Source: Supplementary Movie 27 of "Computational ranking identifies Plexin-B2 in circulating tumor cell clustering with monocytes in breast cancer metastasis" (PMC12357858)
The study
The authors examine the transmembrane protein Plexin-B2 (PLXNB2) in breast tumor cells. They lower or remove it and test tumor cell behavior in culture, in blood and in mice.

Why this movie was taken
It is the control (siCon, non-targeting siRNA) for Fig. S5a; a companion movie shows cells given a PLXNB2 siRNA (siPB2-11). The cells are probably human triple-negative MDA-MB-231 cells, but the movie list does not name the line. In the standard assay, 20,000 cells dispersed to a single-cell suspension are placed per well on a non-adhesive PolyHema coating and followed in an IncuCyte live imager. Single panel, green fluorescence; green is probably the Luc2-eGFP label carried by the tumor cells, and is not a PLXNB2 signal. The background glow is uneven, brighter toward the right edge. Scale bar 300 µm; field 1.70 x 1.27 mm. Eight frames; no clock is printed and the frame interval is not stated (the paper describes monitoring for up to 24 h).

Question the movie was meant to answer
How are control tumor cells arranged in suspension, and does that arrangement change over time?

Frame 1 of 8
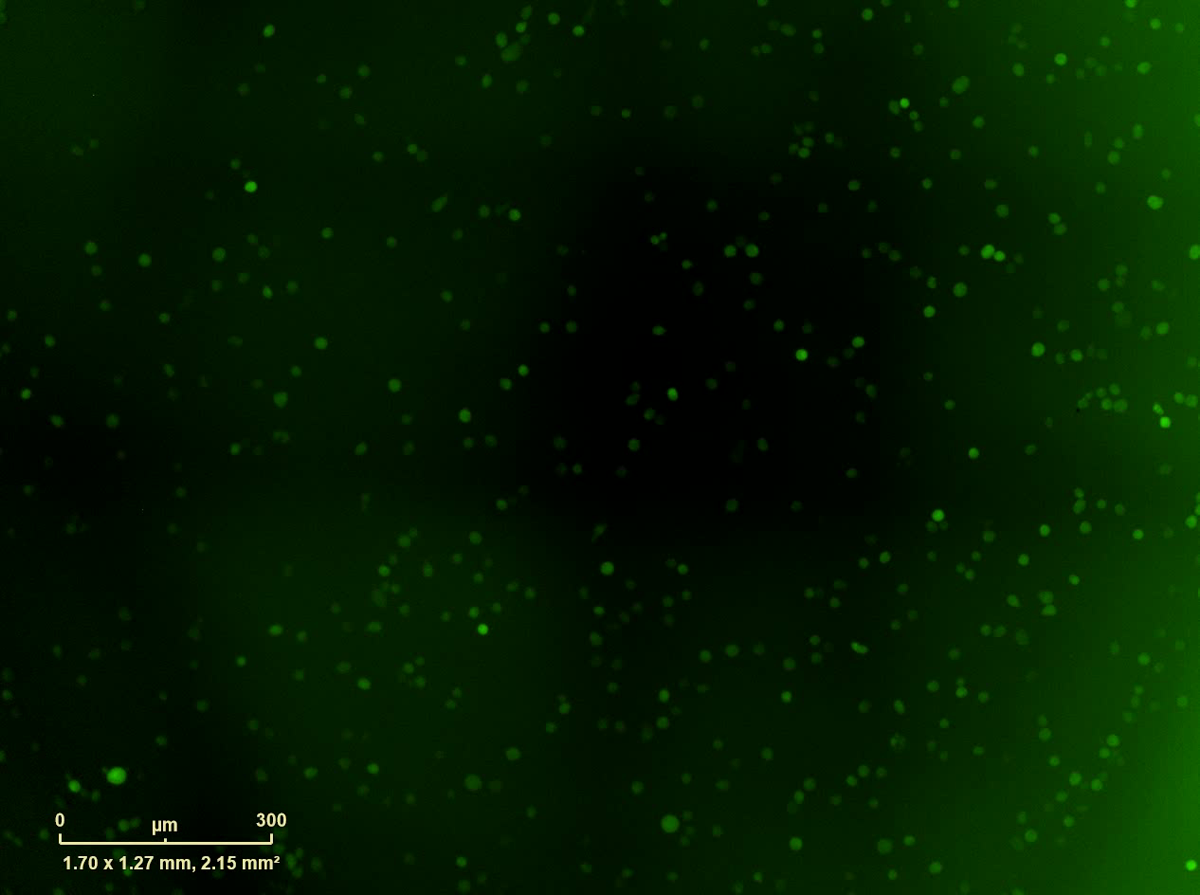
These are probably MDA-MB-231 breast tumor cells, deprived of anything to hold on to. On the PolyHema coating, integrins cannot build focal adhesions, so the cortical actomyosin pulls each cell into a sphere and the only adhesive partners left are other cells. This mimics a carcinoma cell shed into blood; in other work, circulating tumor cells that travel as clusters survive and seed metastases better than single ones. MDA-MB-231 cells have little E-cadherin, so aggregation must lean on other surface proteins, and the study asks whether PLXNB2 is among them. These control cells should retain normal PLXNB2, but the signal, probably the Luc2-eGFP label, marks only where cells are and not the protein.

At the start the population is essentially dispersed: several hundred round cells, most about 15 µm across, lie separately over the field. A few pairs and loose groups of three or four sit close together, which could reflect incomplete dissociation, early contacts or chance settling, and one frame cannot tell these apart. Brightness differs from cell to cell, probably through reporter level and focal depth. A few cells are clearly larger, perhaps polyploid or unresolved doublets. Clustering would now require cells to drift or crawl into contact and then stay attached.

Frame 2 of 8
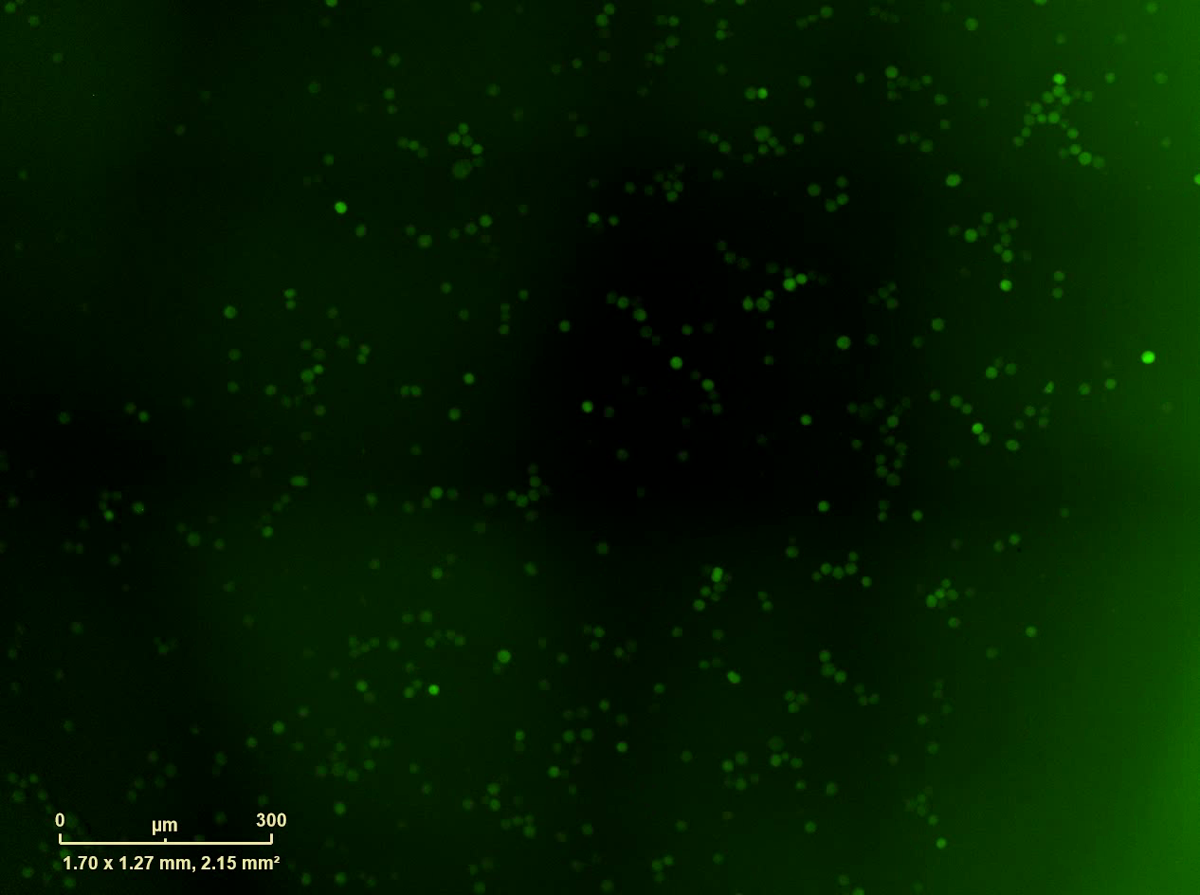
The control cells have begun to gather: many now sit in short chains, branched strings and loose groups of roughly three to fifteen, with emptier spaces between, where they were mostly scattered singles before. Individual cells cannot be matched between the frames, and the area toward the right edge has lost most of its cells, so the population was displaced well beyond a cell's own spacing. Rounded cells without traction could hardly crawl that far, so settling and slow fluid flow probably brought them together.

The open, branched shape suggests cells that meet by chance and tend to stay where they touch, as in early aggregation of sticky particles. Contacts are still weak or incomplete: members remain round with separate outlines, some with gaps, and none have flattened together. Flow alone could crowd cells, so adhesion is not yet proven. If PLXNB2 contributes, it could act here by binding class 4 semaphorins on neighbours, but this signal cannot show that.

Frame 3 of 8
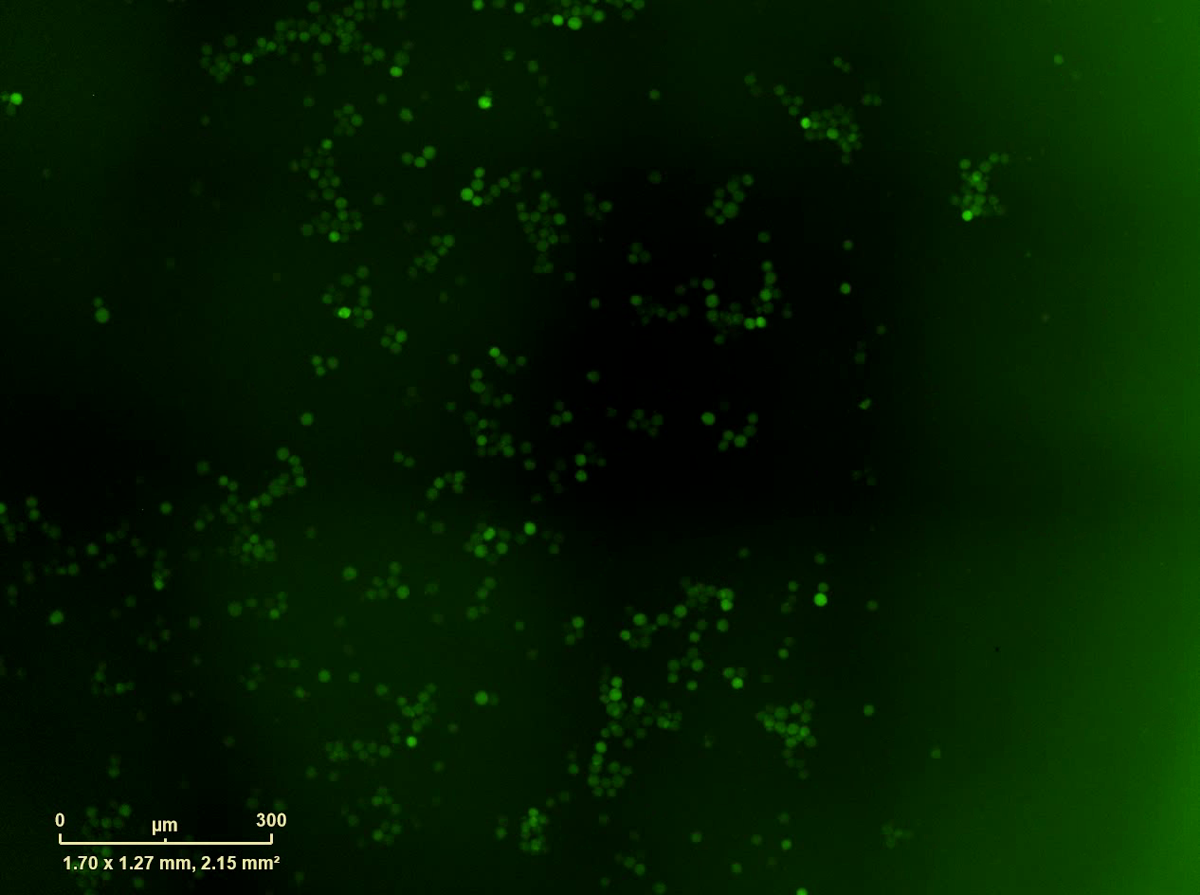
The control cells are moving from small strings to larger aggregates: many now sit in groups of roughly ten to thirty, with a longer branched band near the upper edge, and fewer remain alone. Growth this stepwise probably comes from small groups colliding and joining as well as from capturing single cells, though neither can be followed directly between these frames. Division is an unlikely main cause, because the groups enlarge as the spaces between them empty.

The area toward the right edge has cleared further, so drift still supplies encounters. One compact group of about twenty remains there with almost no loose neighbours, which fits cells holding together rather than merely being crowded, but does not prove it. Some groups are now packed several cells wide, perhaps as members roll into positions with more contacts. Most cells still keep round, separate outlines, so strong junctions and actomyosin-driven compaction are not yet evident.

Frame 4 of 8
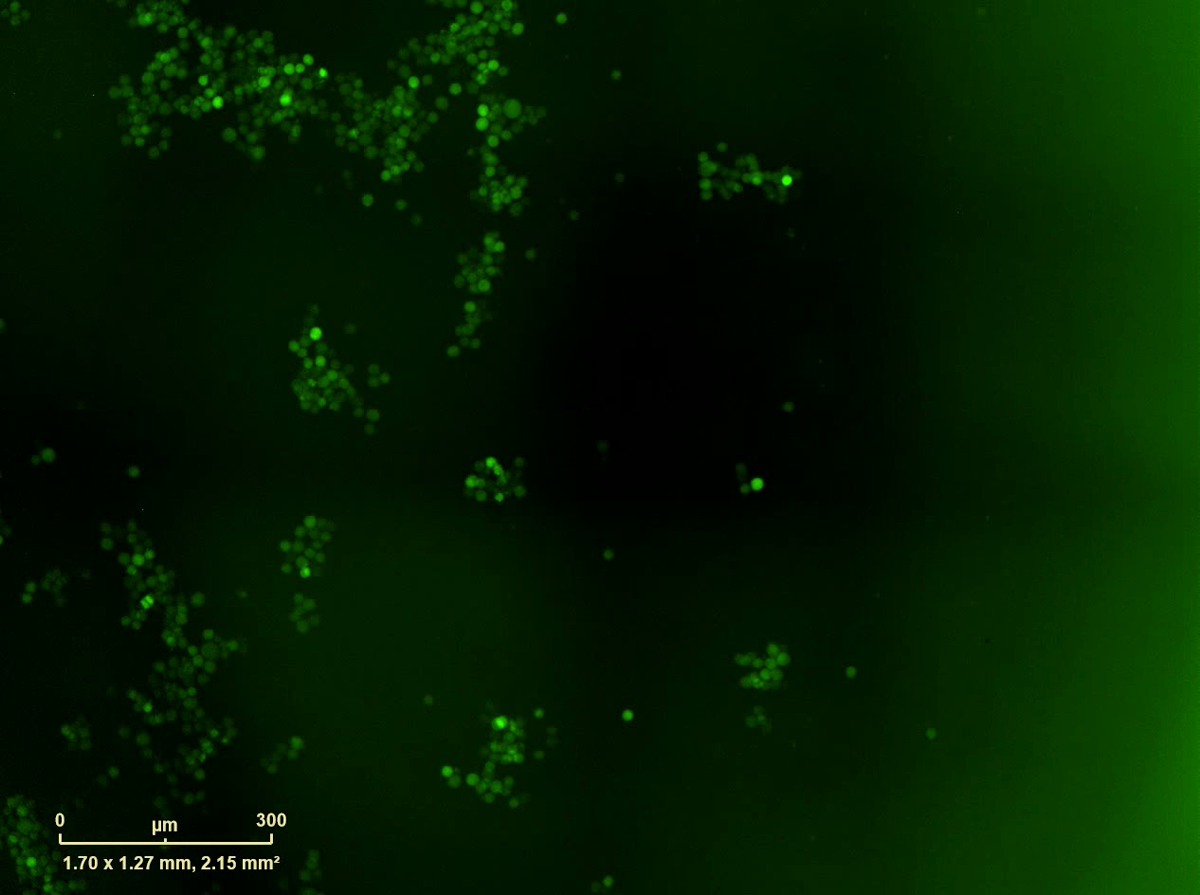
The control cells have shifted from many small groups to a few large ones. Most now belong to a branched network of probably more than two hundred cells along the upper edge, a looser band at the lower left, or separate islands of roughly ten to sixty, and very few singles remain. This jump in size points to whole clusters merging, since adding one cell at a time would hardly build such a network, though the collisions themselves fall between frames.

The case for adhesion is now stronger: uniform drift would carry singles and groups alike, yet the spaces between islands are almost clean, and narrow arms persist with little around them. Converging flow could still help bring the cells together.

In the denser islands cells appear to overlap, so some probably stack in more than one layer, gaining contacts. The network still has holes and ragged edges, and its cells stay round, so adhesion is outpacing compaction.

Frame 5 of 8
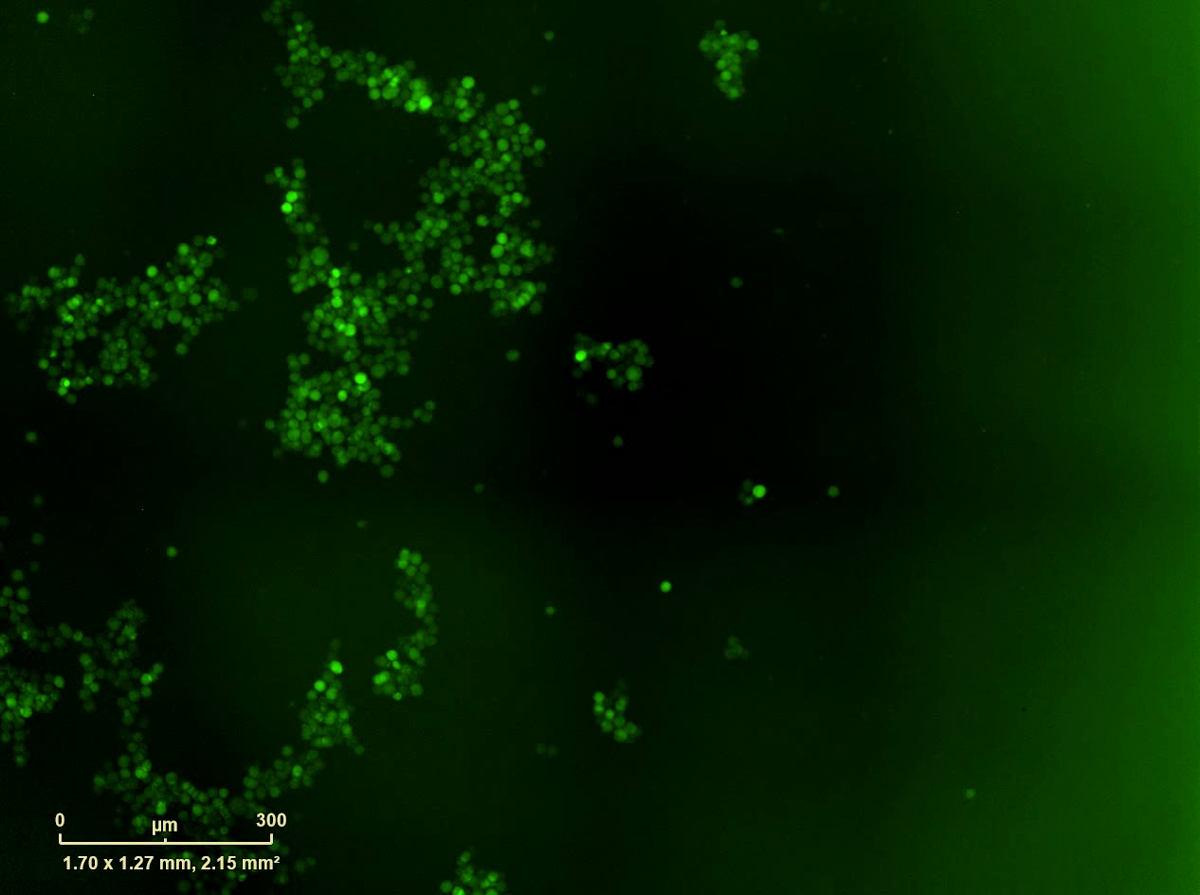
The control cells are now gathered into still larger aggregates, and part of one can be followed moving as a unit. The right-hand arm of the network lies about 190 µm farther from the upper edge with the pattern of its bright cells preserved, and it now forms a flank of a connected mass of probably more than three hundred cells, in space that held only a few islands before. A separate island of about a hundred sits beside this mass. Some of these cells may have come from outside the field, so the gain need not all be local merging. Rounded cells without traction could hardly crawl that far in step, so fluid flow probably carried whole clusters. It was not uniform: in the sparse area a small group with one bright cell moved only about 13 µm, while a dim group nearby moved about 100 µm.

The arm kept its cells together over many cell diameters, which supports contacts that bear some load, though flow could also have moved neighbours together. The mass now borders a large, nearly enclosed gap that was not there before, so arms have been brought round each other without yet closing. Cells overlap more in the thicker parts, so stacking probably continues, but outlines remain round and the edges ragged. Cells are joining faster than cortical tension and maturing junctions can pull them into smooth spheroids.

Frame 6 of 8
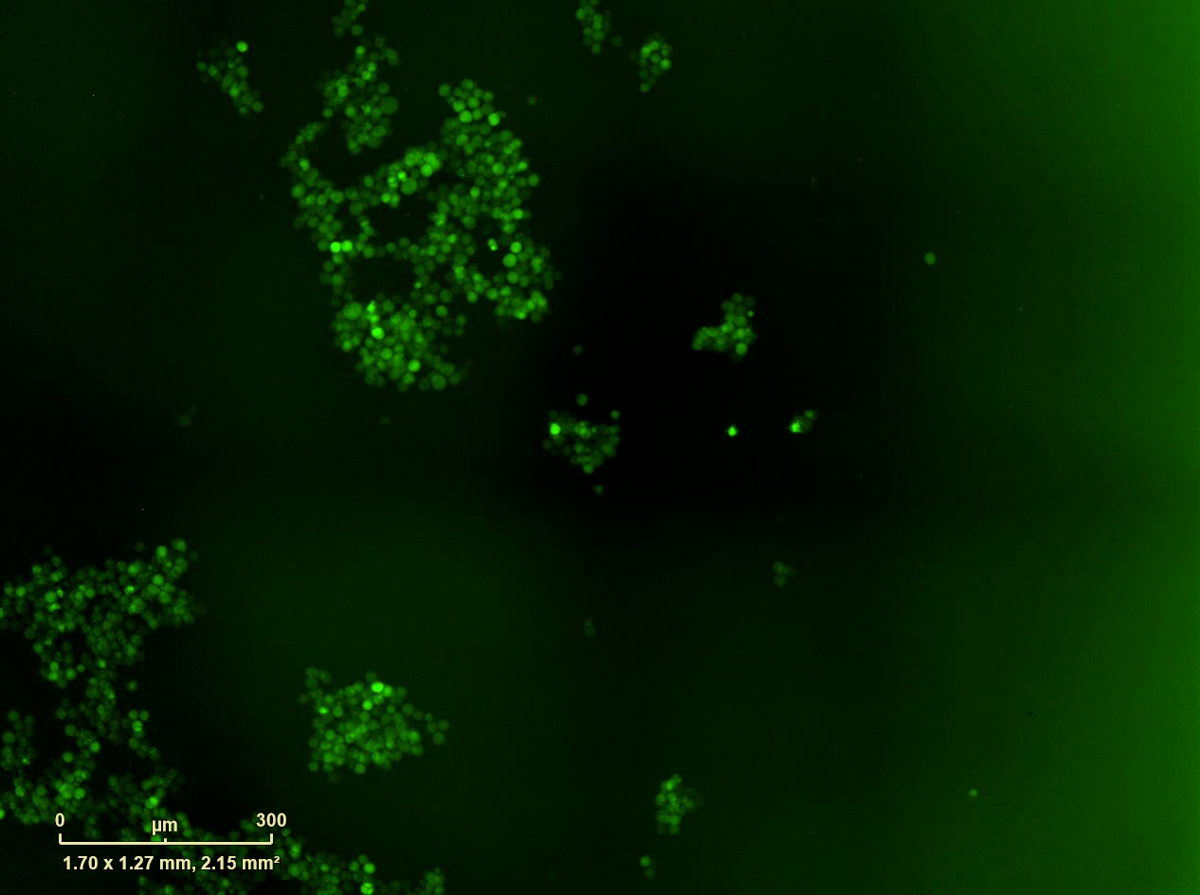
The largest control aggregate is now breaking as well as folding. Its lower lobe, about a hundred cells, has parted at a narrow neck and lies about 440 µm nearer the lower edge as a compact island. The island keeps the lobe's bright cells, its corner tab and even a thin side arm only a cell or two wide, so most contacts inside it held while those across the neck failed. Flow probably pulled it away: the separate left-hand island travelled about 420 µm in the same direction and now adjoins the lower-left network, whereas the far flank of the large aggregate moved only about 20 µm. A neck gives few cells to share the load, which could explain why it parted there. The two elongated groups that lay in the lobe's path are gone from their places, probably carried to the lower edge.

The part that remains is folding in on itself. The band above its open gap has swung like a hinge, by roughly 60° and about 125 µm at its middle, and reaches the left arm, which itself moved about 100 µm. Thin bridges of cells now split the gap into smaller holes. Because these parts converge while the flank stays, drift of a rigid mass cannot explain it. Touching arms probably zip together as cells gain neighbours, perhaps helped by cortical contraction, though uneven flow could also fold the mass.

Cells remain individually round, so this is rearrangement and denser packing, not yet the flattened contacts of a mature spheroid.

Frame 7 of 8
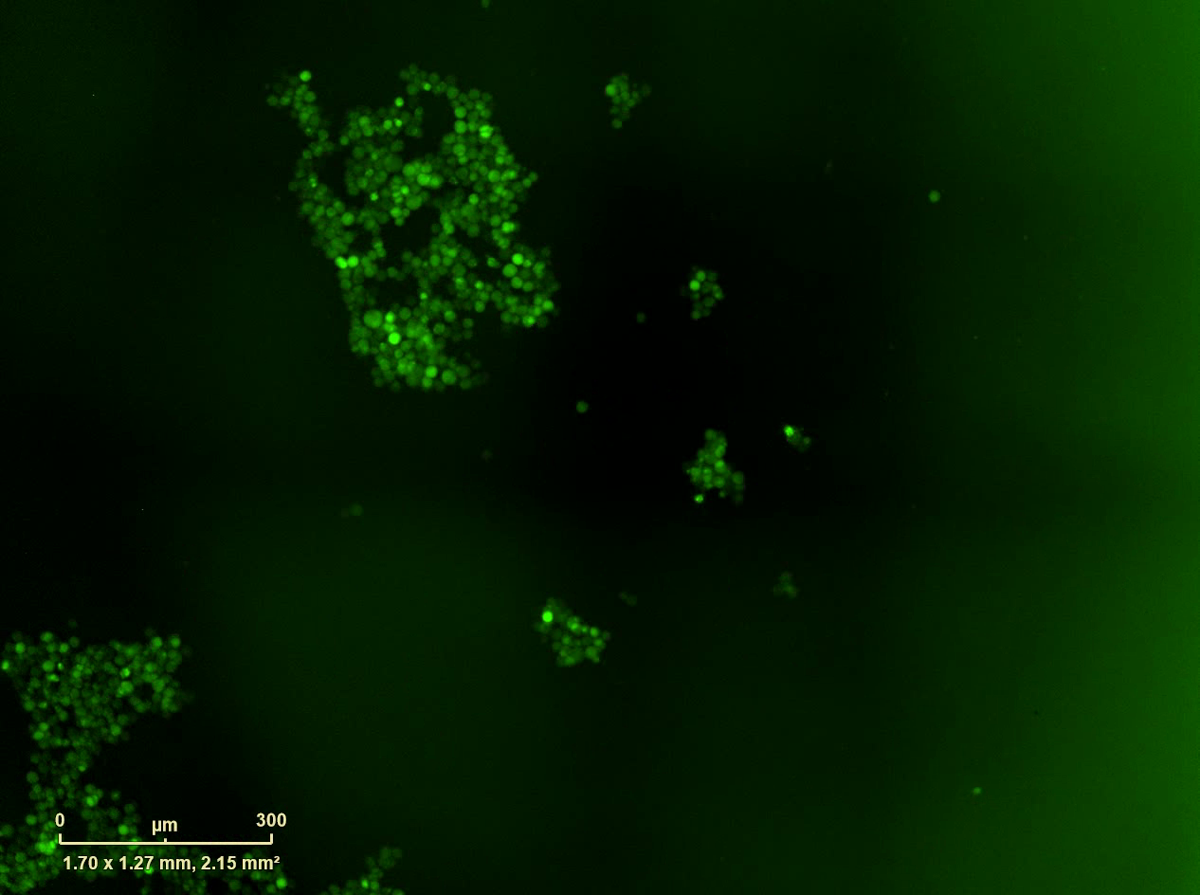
The control cells keep consolidating their largest aggregate. A small group with one bright cell, separate before, appears to have docked onto its left arm. The lobe that hung from its top has folded inward, leaving smaller holes. Because the lower lobe stayed nearly in place, these upper parts moved relative to it; adhesion probably holds each new contact, while flow or contraction could supply the movement.

Elsewhere, clusters travel intact. An island of about thirty cells, recognizable by its bright cell, moved roughly 270 µm and kept its cells together. The lower-left network shifted about 130 µm with its T shape preserved and its band more filled in. A bright single cell seems to have been captured by a passing group. Yet two tiny clusters hardly moved, so flow was patchy.

The island of about a hundred is gone, but no shed singles mark its place, so it was probably carried toward or past the lower edge rather than dispersed. Cells still look round, short of a smooth spheroid.

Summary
Control tumor cells, probably MDA-MB-231, cannot build focal adhesions on the non-adhesive coating, so they round up and have only each other to hold. Random contacts, probably supplied by settling and patchy fluid flow, become clusters when surface adhesion holds them. No clock or interval is given, so times are frame numbers. In frame 1 several hundred cells are mostly single. By frame 2 they form short strings and groups of three to fifteen, with about half still single, and by frame 3 many groups of ten to thirty. At frame 4 most belong to large networks or islands and few singles remain, which implies clusters merging. From frame 4 to 7 whole arms and islands are displaced with their cells together. Between frames 5 and 6 the largest aggregate also loses a lobe of about a hundred cells, which travels on as an island, while the rest folds; by frame 7 it apparently gains a small group. Cells stay individually round and edges ragged, so adhesion and rearrangement outpace compaction into smooth spheroids. Frame 8 repeats frame 7 and adds no time point.

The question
Control cells start as a dispersed suspension and end mostly in large, loosely packed clusters, so their arrangement changes strongly. The movie answers this descriptive question clearly: compare frame 1 (singles) with frame 3 (small groups), frame 4 (networks, few singles) and frames 6 and 7 (large aggregates). Growth is not one-way, because an aggregate can also split. It answers the mechanism only partly. Cohesion during displacement supports real adhesion, but flow brings cells together, cells cross the field borders and few can be tracked, so rates and cluster numbers are uncertain. It says nothing alone about PLXNB2, which is not labelled. In the siPB2-11 companion field the cells also leave the single state, but the largest aggregate in view at the end covers the area of roughly 170 cells, against roughly 450 here. That fits weaker clustering, but one field each, with clusters crossing the borders, needs replicates.

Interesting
1. A lobe of about a hundred cells parts from the large aggregate at a narrow neck between frames 5 and 6 and travels about 440 µm, yet keeps its shape and a side arm a cell or two wide. Contacts probably bear load but fail where few cells share it. Confidence: high for the split, low for the cause, because the force is unknown. Test: calibrated shear at different ages, with calcium chelation, PLXNB2 loss and removal of hyaluronan, which in other work MDA-MB-231-derived clusters need to withstand shear (PMC12881594).

2. The rest of that aggregate folds: a band swings roughly 60° toward the left arm while the far flank hardly moves, and by frame 7 a notch closes and one inner hole shrinks. Actomyosin contraction or zippering could drive this, but uneven flow could too. Confidence: high for the folding, low for the cause. Test: blebbistatin or a ROCK inhibitor, with flow tracked by inert beads.

3. Two tiny clusters hardly move between frames 6 and 7 while larger ones travel 100 to 280 µm, yet the same two moved together by 100 to 130 µm between frames 5 and 6. Firm attachment to coating defects is therefore unlikely, and flow that varies with place and time fits better. Confidence: high for the difference, moderate for the cause. Test: beads beside the clusters at short intervals.

